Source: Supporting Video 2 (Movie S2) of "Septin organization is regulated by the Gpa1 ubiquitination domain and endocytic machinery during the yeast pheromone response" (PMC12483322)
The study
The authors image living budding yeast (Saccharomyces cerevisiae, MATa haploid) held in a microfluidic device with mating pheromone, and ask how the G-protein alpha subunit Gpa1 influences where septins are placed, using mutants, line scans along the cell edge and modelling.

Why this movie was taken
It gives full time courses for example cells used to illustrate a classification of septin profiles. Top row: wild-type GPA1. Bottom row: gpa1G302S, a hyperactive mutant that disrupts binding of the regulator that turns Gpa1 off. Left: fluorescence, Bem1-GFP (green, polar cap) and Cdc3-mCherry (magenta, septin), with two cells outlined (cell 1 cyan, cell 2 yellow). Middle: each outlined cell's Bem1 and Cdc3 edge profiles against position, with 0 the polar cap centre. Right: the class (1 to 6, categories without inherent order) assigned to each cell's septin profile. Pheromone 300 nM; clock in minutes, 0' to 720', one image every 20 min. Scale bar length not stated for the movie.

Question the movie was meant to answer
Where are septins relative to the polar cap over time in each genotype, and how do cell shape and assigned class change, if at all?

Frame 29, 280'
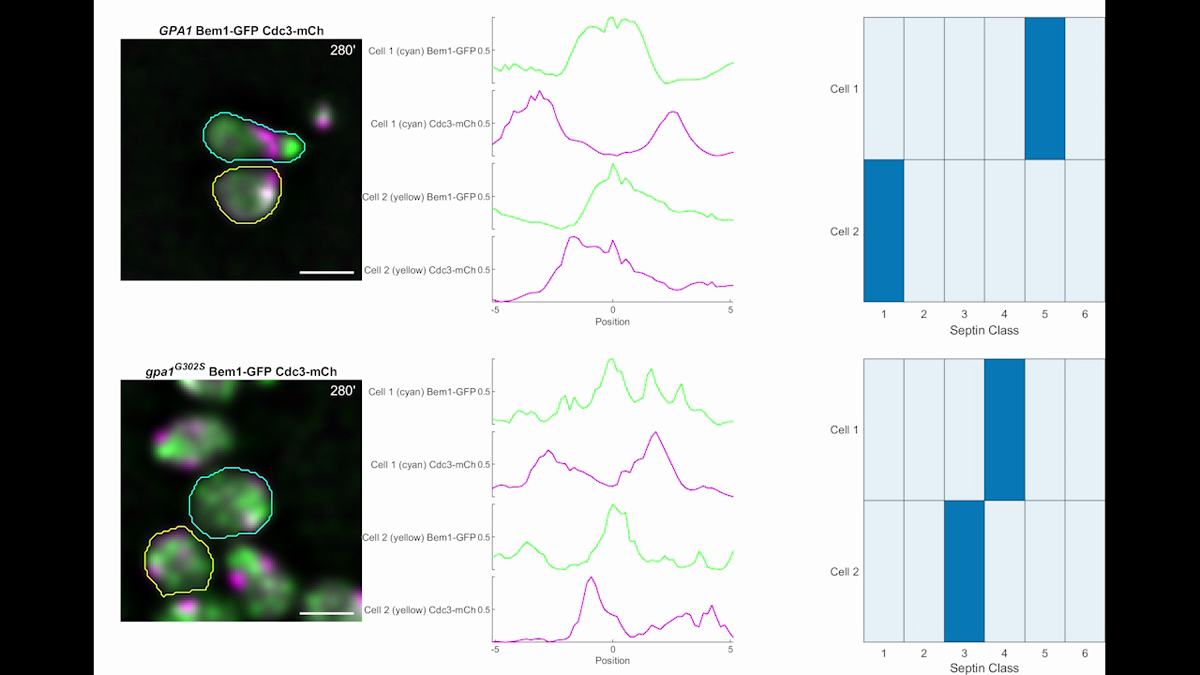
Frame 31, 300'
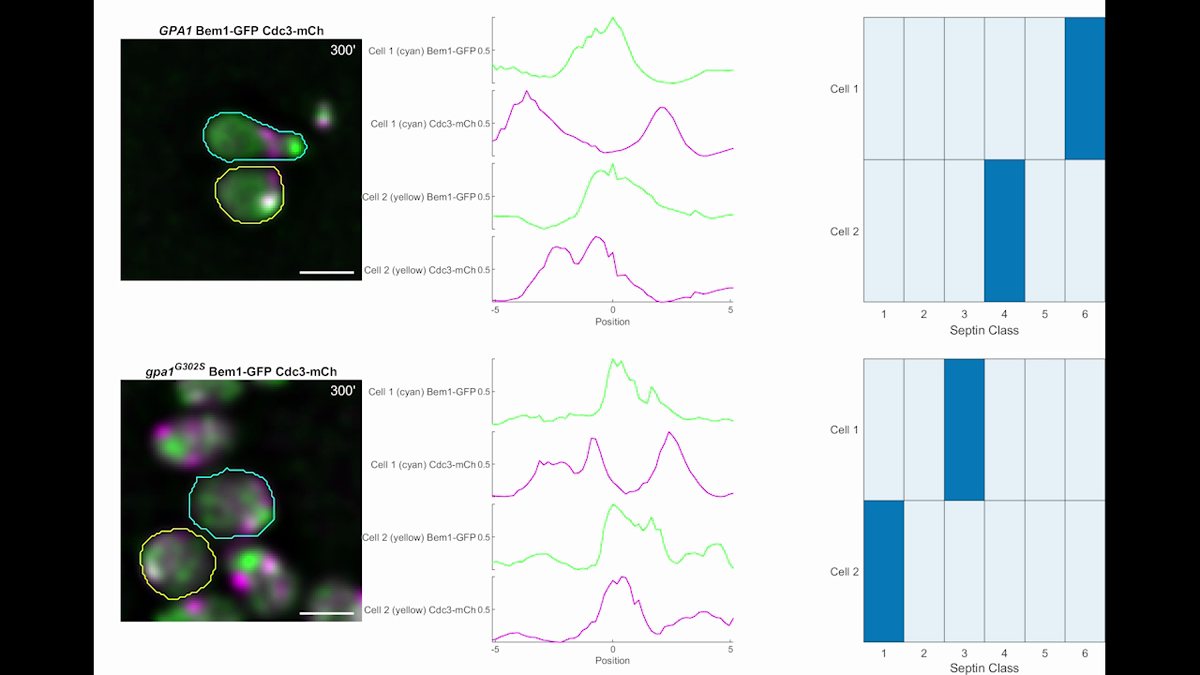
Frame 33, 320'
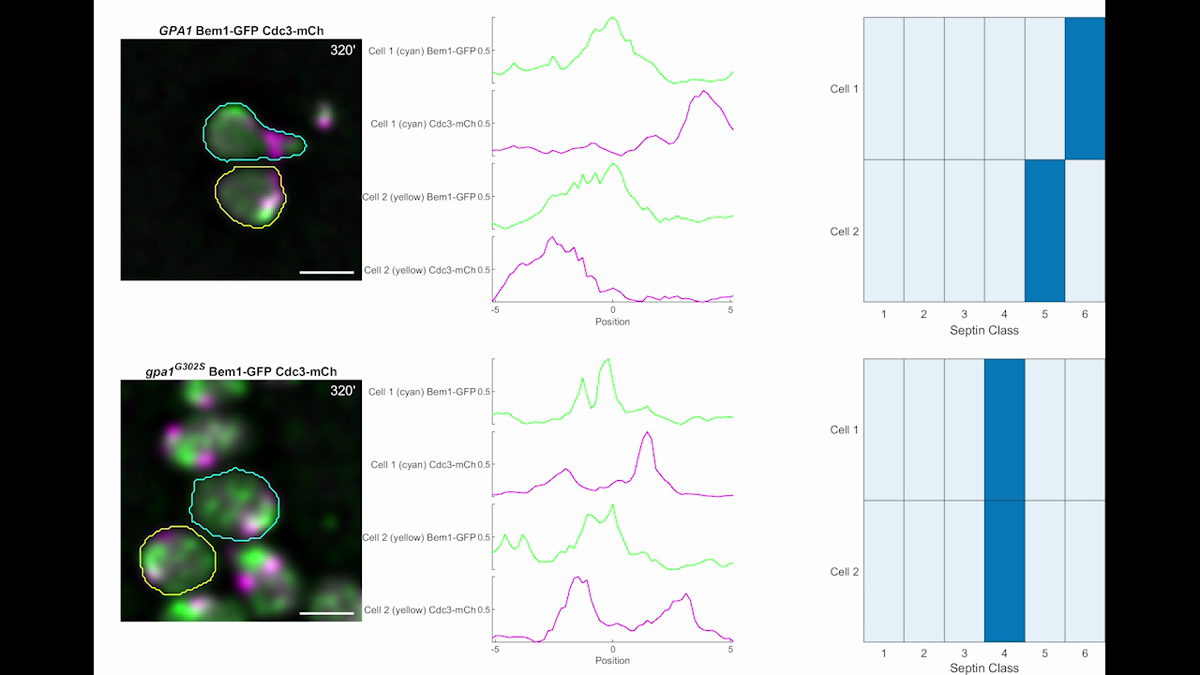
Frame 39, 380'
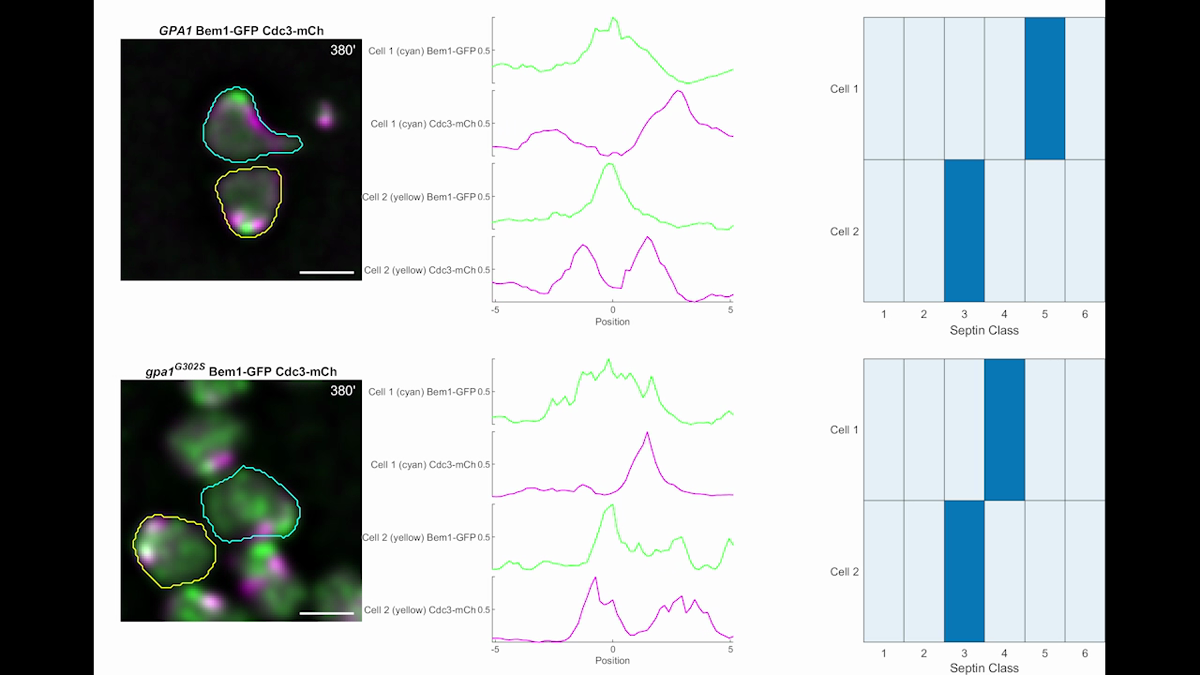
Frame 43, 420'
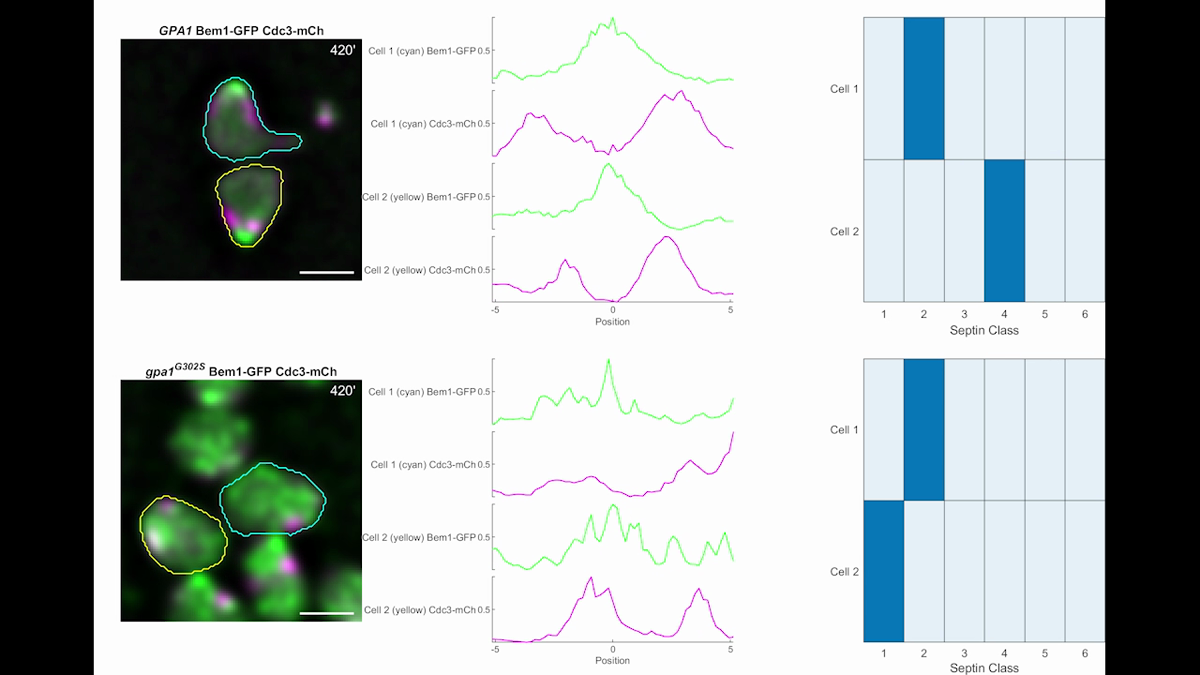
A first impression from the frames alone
Polarity relocates in two modes: the cap slides along the edge of a cell without a projection but jumps out of a septin-collared projection. Seen: in the lower wild-type cell, before it has a projection, the Bem1 cap passes through successive edge positions from the partner-side corner to the far end (about 280'-360'). After the same cell has built a projection with Cdc3 on both sides of its neck, the tip cap is replaced between 600' and 620' by a bright patch on the cell body, with weak Bem1 still at the tip and no cap seen crossing the neck. The upper cell behaves likewise between 300' and 320'. Established: septins can act as cortical diffusion barriers, and competing polarity sites can disassemble and reform elsewhere. Inference: a septin collar or narrow neck may block sliding, so a collared tip can only turn by losing its cap and starting a new one. This would give septin position a role in how the cell re-aims. Sampling every 20 min could hide a fast slide.

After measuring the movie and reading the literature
Yeast abandons a mating projection, repolarizing elsewhere
In two of two wild-type cells in this movie the growth patch left the tip of a mating projection and a new patch appeared on the cell body, but with 20-minute sampling and no septin test the movie cannot show that the septin collar causes this.

The tests that could settle this idea, fast imaging and septin inactivation, cannot be run on this movie. What follows is two wild-type cells sampled every 20 minutes.

In pheromone, a haploid yeast cell gathers polarity proteins into a cap that drives a mating projection, with septins at its base. The first reader proposed that the cap slides when there is no projection but jumps when it lies beyond a septin collar.

The events are there. In the lower wild-type cell the Bem1 peak moves gradually, 353, 326, 309 and 264 degrees from 280' to 340', with Cdc3 trailing. The cell then builds a projection flanked by Cdc3. At 600' the tip cap is 5.25 times the cell median and a weak body patch reaches 1.97; at 620' the body has 3.43 and the tip 1.73; at 640' only the body patch remains. No cap is seen in the neck, where Cdc3 persists. The upper cell switches from tip to body between 300' and 320'. Both cells then grow at the new site and the old tip stalls, which argues against an imaging error. So 2 of 2 clear departures from a septin-flanked tip look like jumps.

Coexisting sites suggest that the new patch arose on the body, but this was seen in 1 of 2 events. The upper cell shows no precursor near its new site at 300'. Weak patches elsewhere, 1.5 to 1.8, did not take over. A fast crossing is not excluded.

The contrast between modes is weaker than claimed. The lower cell's slide follows a period, 200' to 260', when its cap faded, returned at a pointed corner and nearly dispersed. One gpa1G302S cell without a projection lost its cap near 180 degrees around 520' and had one near 90 degrees by 540'. That counterexample is imperfect: a weak intermediate peak could be sliding, and septins already lay near the new site. Collar, neck shape, distance and time all change together, so cause is untested.

Movie S1 is DIC only; it shows new projections from the body but not the cap. The source passages and figures checked do not describe these relocations. Fig 3C shows the same cells as class examples, and profiles are re-centred on the cap. Figures 2 and 4-11 and Supplemental Fig S6 were not opened.

Assembly, disassembly and movement of polarity sites in mating yeast are known (nearest opened paper). Geometry alone can change cap stability, and septin rings confine Cdc42 in budding. I judge this a clear example of known behaviour; a septin collar as commitment is possible but unlikely on present evidence.

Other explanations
1. Septin collar blocks sliding. For: 2 of 2 WT jumps start from a tip beyond persistent neck Cdc3; a septin ring is described as confining Cdc42 in budding. Against: a mutant cell without a projection also lost and re-formed its cap, though with septin patches present and a possible intermediate, so this is weak evidence against; the lower WT cell also lost and regained its cap at 180-260', though at a pointed corner with one-sided Cdc3. Collar, narrow neck, distance and time are confounded. About 0.17.
2. Projection geometry or distance. For: cap stability depends on projection shape in a model and in LatA-treated cla4 cells, lowest in short projections. Against: that model favours the neck, and no cap was seen there here. About 0.3 as a contributor.
3. Fast slide hidden by 20-min sampling. For: gradual moves reached 45° per frame. Against: coexisting sites in the lower cell. About 0.25 (lower), 0.4 (upper).
4. Imaging artefact. Against: the cell outline bulges at the new site and the old tip stalls, and tip and body are compared within one frame. About 0.03 for the jumps; the diffuse 180-260' phase could partly be focus or display scaling.

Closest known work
Nearest opened: PMC10569529: polarity sites in mating yeast assemble, disassemble and move round the cortex. Left as new: only that 2 of 2 tip departures here leave a septin-flanked projection without a cap seen in the neck. PMC9027094 (opened): moving polarity sites during mating; no septin passage returned. PMC6013239 (opened): cap stability depends on projection geometry; model plus LatA-treated cla4 cells. PMC3730058 (opened): septin ring confines Cdc42 at the bud, not in mating. PMC8315557 (abstract only): clusters assemble, disassemble and move. PMC12483322: source. From memory, not read: Kelley 2015 (septins and polar cap mobility) and Bidlingmaier & Snyder 2004 (cycles of growth termination and initiation) may be closer; the ids I guessed were not in the open collection.

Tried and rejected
A strict two-mode rule is not supported: cap loss and re-formation was also seen without a projection (1 mutant cell; and the lower WT cell early), each with the limits stated. Artefact rejected for both jumps. Repeat with Bem1 in Movie S1 not possible. A rule that septins trail a sliding cap fails: Cdc3 trails in the WT move and leads in the mutant one. First segmentation replaced.

